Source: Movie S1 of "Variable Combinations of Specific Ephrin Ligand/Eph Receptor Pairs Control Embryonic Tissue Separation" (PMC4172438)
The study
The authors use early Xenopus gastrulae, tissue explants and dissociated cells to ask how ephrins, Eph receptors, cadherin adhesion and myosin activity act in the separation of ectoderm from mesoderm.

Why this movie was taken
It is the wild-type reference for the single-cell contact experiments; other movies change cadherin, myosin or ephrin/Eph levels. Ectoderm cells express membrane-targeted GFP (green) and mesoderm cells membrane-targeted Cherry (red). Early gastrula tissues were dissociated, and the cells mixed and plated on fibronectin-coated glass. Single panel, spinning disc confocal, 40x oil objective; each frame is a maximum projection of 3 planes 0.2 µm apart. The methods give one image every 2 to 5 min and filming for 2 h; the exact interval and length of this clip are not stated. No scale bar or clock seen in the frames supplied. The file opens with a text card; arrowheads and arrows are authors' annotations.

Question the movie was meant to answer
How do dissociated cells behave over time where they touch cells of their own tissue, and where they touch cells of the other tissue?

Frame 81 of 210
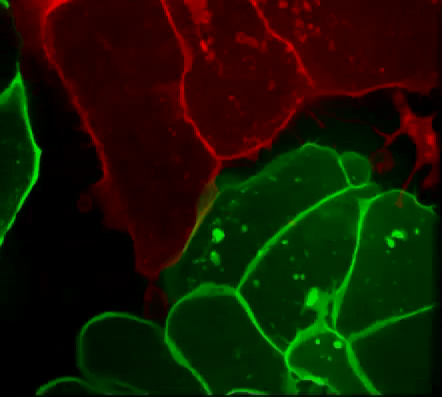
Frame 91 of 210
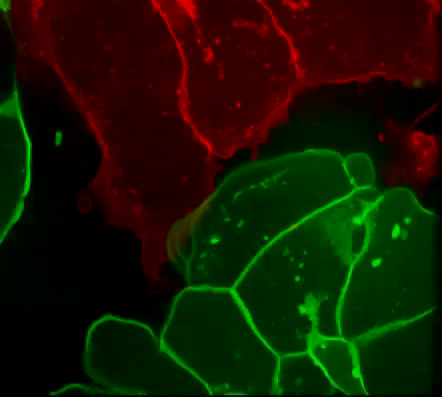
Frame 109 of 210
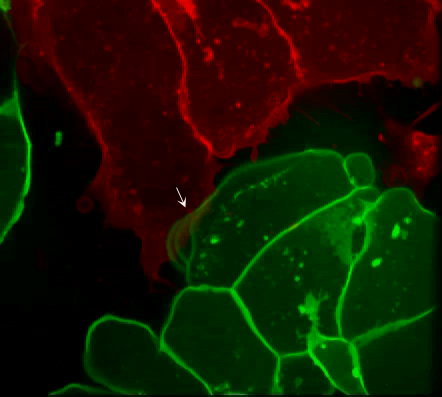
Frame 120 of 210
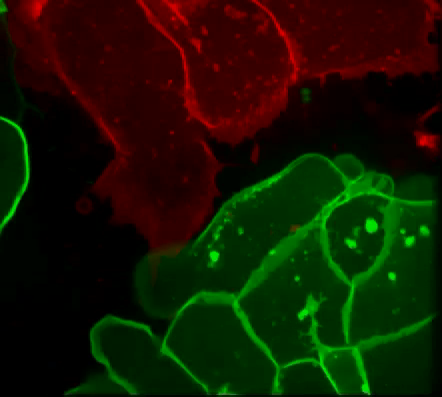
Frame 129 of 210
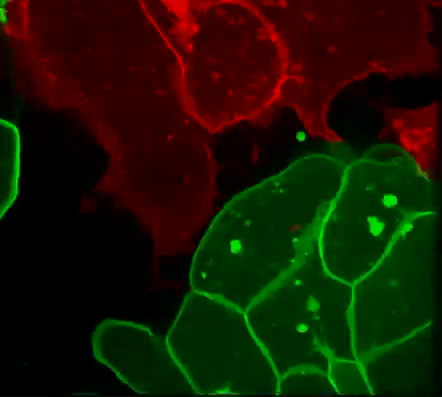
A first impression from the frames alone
A row of GFP puncta lines up behind the heterotypic face while the overlap is being lost. Seen: at 91-109 small GFP-positive puncta form an arc parallel to the ectoderm margin. At 113-120, once the layered overlap has gone, a denser beaded line follows the flank, and at 125-129 it is no longer evident. Same-tissue borders show no comparable beaded line at those times. Inference: this could be membrane taken up or folded during retraction, possibly endocytosis of adhesion or ephrin-Eph complexes, or the rear of a collapsing lamella. No Cherry is evident in the puncta, so uptake of mesoderm membrane is not shown. The notes do not mention the row.

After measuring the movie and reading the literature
A brief dotted line inside one cell's edge
In one frog ectoderm cell, at one clear time point, a short beaded line of membrane label lies inside a bulging edge that had already lost contact with mesoderm there; it may be a membrane fold, but ordinary vesicles or a change of focus are not excluded.

The tests that would identify this structure could not be run: single planes, fast imaging, tracers and more detachments are all missing. The one test of alignment came out against a special row: puncta are not significantly more aligned than puncta reshuffled along the flank, p = 0.14 and 0.11.

What is seen is one event in one ectoderm cell, in one movie of 13 distinct exposures plus a card. At 91-110 a thin, partly continuous GFP line lies inside the flank. Its longest piece is 29-38 px depending on compression within the exposure, against at most 22 px for flank structures in the other 12 exposures. At 111-120 the margin looks thick and beaded with separate puncta beside it, but no interior piece is longer than usual. At 121-130 the row is not evident.

The timing differs from the first reading. Mesoderm membrane lay against this stretch at 61-80 and had withdrawn by 81-90; the line is first seen afterwards, beside a free edge, while overlap persists further down the flank. In the laboratory frame the next margin lies within about 4 px of the line, 23 px inside the earlier edge. Fixed debris excludes stage drift, but cell vertices moved about 12 px, so a line moving with the cell would not meet the new margin.

Puncta do not report detachment. They crowd this flank through most of the movie and are densest during attachment at 61-80. In the blebbistatin movie they accumulate without detachment, but the rise accompanies contact formation, so it does not exclude uptake linked to contact. Cherry in the line is not convincing. None of five other movies showed a second case, but none holds another wild-type ectoderm-mesoderm detachment.

I lean, at about 40%, to a membrane fold at the base of a bulge or fringe; ordinary vesicles or a shifted optical slice follow at about 35%. The nearest known result is membrane signal at bleb bases that fades on retraction (PMC13213987), and ectoderm cells in this system bleb. Other bulges in the same cell lacked a clear line. Retraction-linked uptake, as in Xenopus endoderm tails, is untested.

The paper does not mention the row. Figure 5A includes the 111-120 exposure, unmarked, and Text S1 names endocytosis only as a modelling caveat. No claim is made beyond this one cell.

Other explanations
1. Ordinary vesicles lined up by chance, or a change of optical slice (about 35%). For: puncta are common in the cell at all times, the flank bias is chronic, and alignment is not significant. Against: the 29-38 px component is the longest interior one on the flank.

2. Endocytosis or macropinocytosis linked to retraction, not ephrin-specific (about 15%). For: Xenopus endoderm tails retract with membrane clusters, vesicles and dextran uptake (PMC5589415); separate puncta are present at 111-120. Against: puncta number in the cell does not rise, 31 at 61-80, 22 at 91-110, 26 at 111-120. No tracer.

3. Trans-endocytosis of Eph-ephrin complexes (about 6%). For: needed for EphB repulsion elsewhere (PMC5836524, PMC6781437). In S2, puncta in the central ectoderm cell rise from 10-22 before clear contact to 30-58 later, so contact-linked uptake is not excluded; time, focus and cell rounding are confounded. Against: no convincing Cherry in the line, and S2 shows that puncta do not need detachment. Transfer into mesoderm was not tested.

4. Material left on the glass or lower surface along an old contact (about 4%). For: the line position is roughly fixed in the laboratory frame while the cell moves. Against: the edge lay 8-20 px further out at 61-90.

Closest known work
Nearest: PMC13213987 (opened). Same: broken line of membrane signal at the base of a bulge, fading as it withdraws, sometimes becoming vesicles. Differs: mammalian cells, fast imaging and EM, no contact between tissues. What is left as new is only a possible single instance at a Xenopus ectoderm-mesoderm face.

PMC5589415 (opened): Xenopus gastrula endoderm tail retraction with membrane clusters and dextran uptake, ephrinB1-dependent. Same: stage, membrane label, membrane gathering at a retracting edge. Differs: endoderm explants, tails, tracers used.

PMC6781437 and PMC5836524 (opened): Eph/ephrin trans-endocytosis in repulsion. Differs: transfer of partner membrane, not seen here.

PMC3046958 (opened): same tissues and detachment; endocytosis only discussed by citation. PMC5537356 (opened): same system; single ectoderm cells bleb; no such row in the passages found. PMC4172438 is the source paper.

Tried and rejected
- Puncta density near the flank as a detachment signal: rejected; chronic and highest during attachment. Segmentation is imperfect at 21-40 and 201-210, and homotypic counts at 121-140 include broad border signal.
- Straight-row permutation test: not significant.
- Segmentation of dim fringes to test every bulge base: failed, tracing mainly blur outside the cell; not used.
- Drift correction from the cell net: unreliable at later exposures; coincidence after 120 not used.
- Stage drift: rejected for 91-120 by fixed debris.
- Blebbistatin movie as evidence against uptake: withdrawn, because puncta rise as contact forms.
- The interval of about 4 min is inferred from Figure 5 labels 12 and 40 min matching exposures 3 and 10; the 20 min label does not fit exposure 6.
- Corrected from the first version: 13 exposures, not 14, as the card had been counted; the line is 29-38 px, not 38.

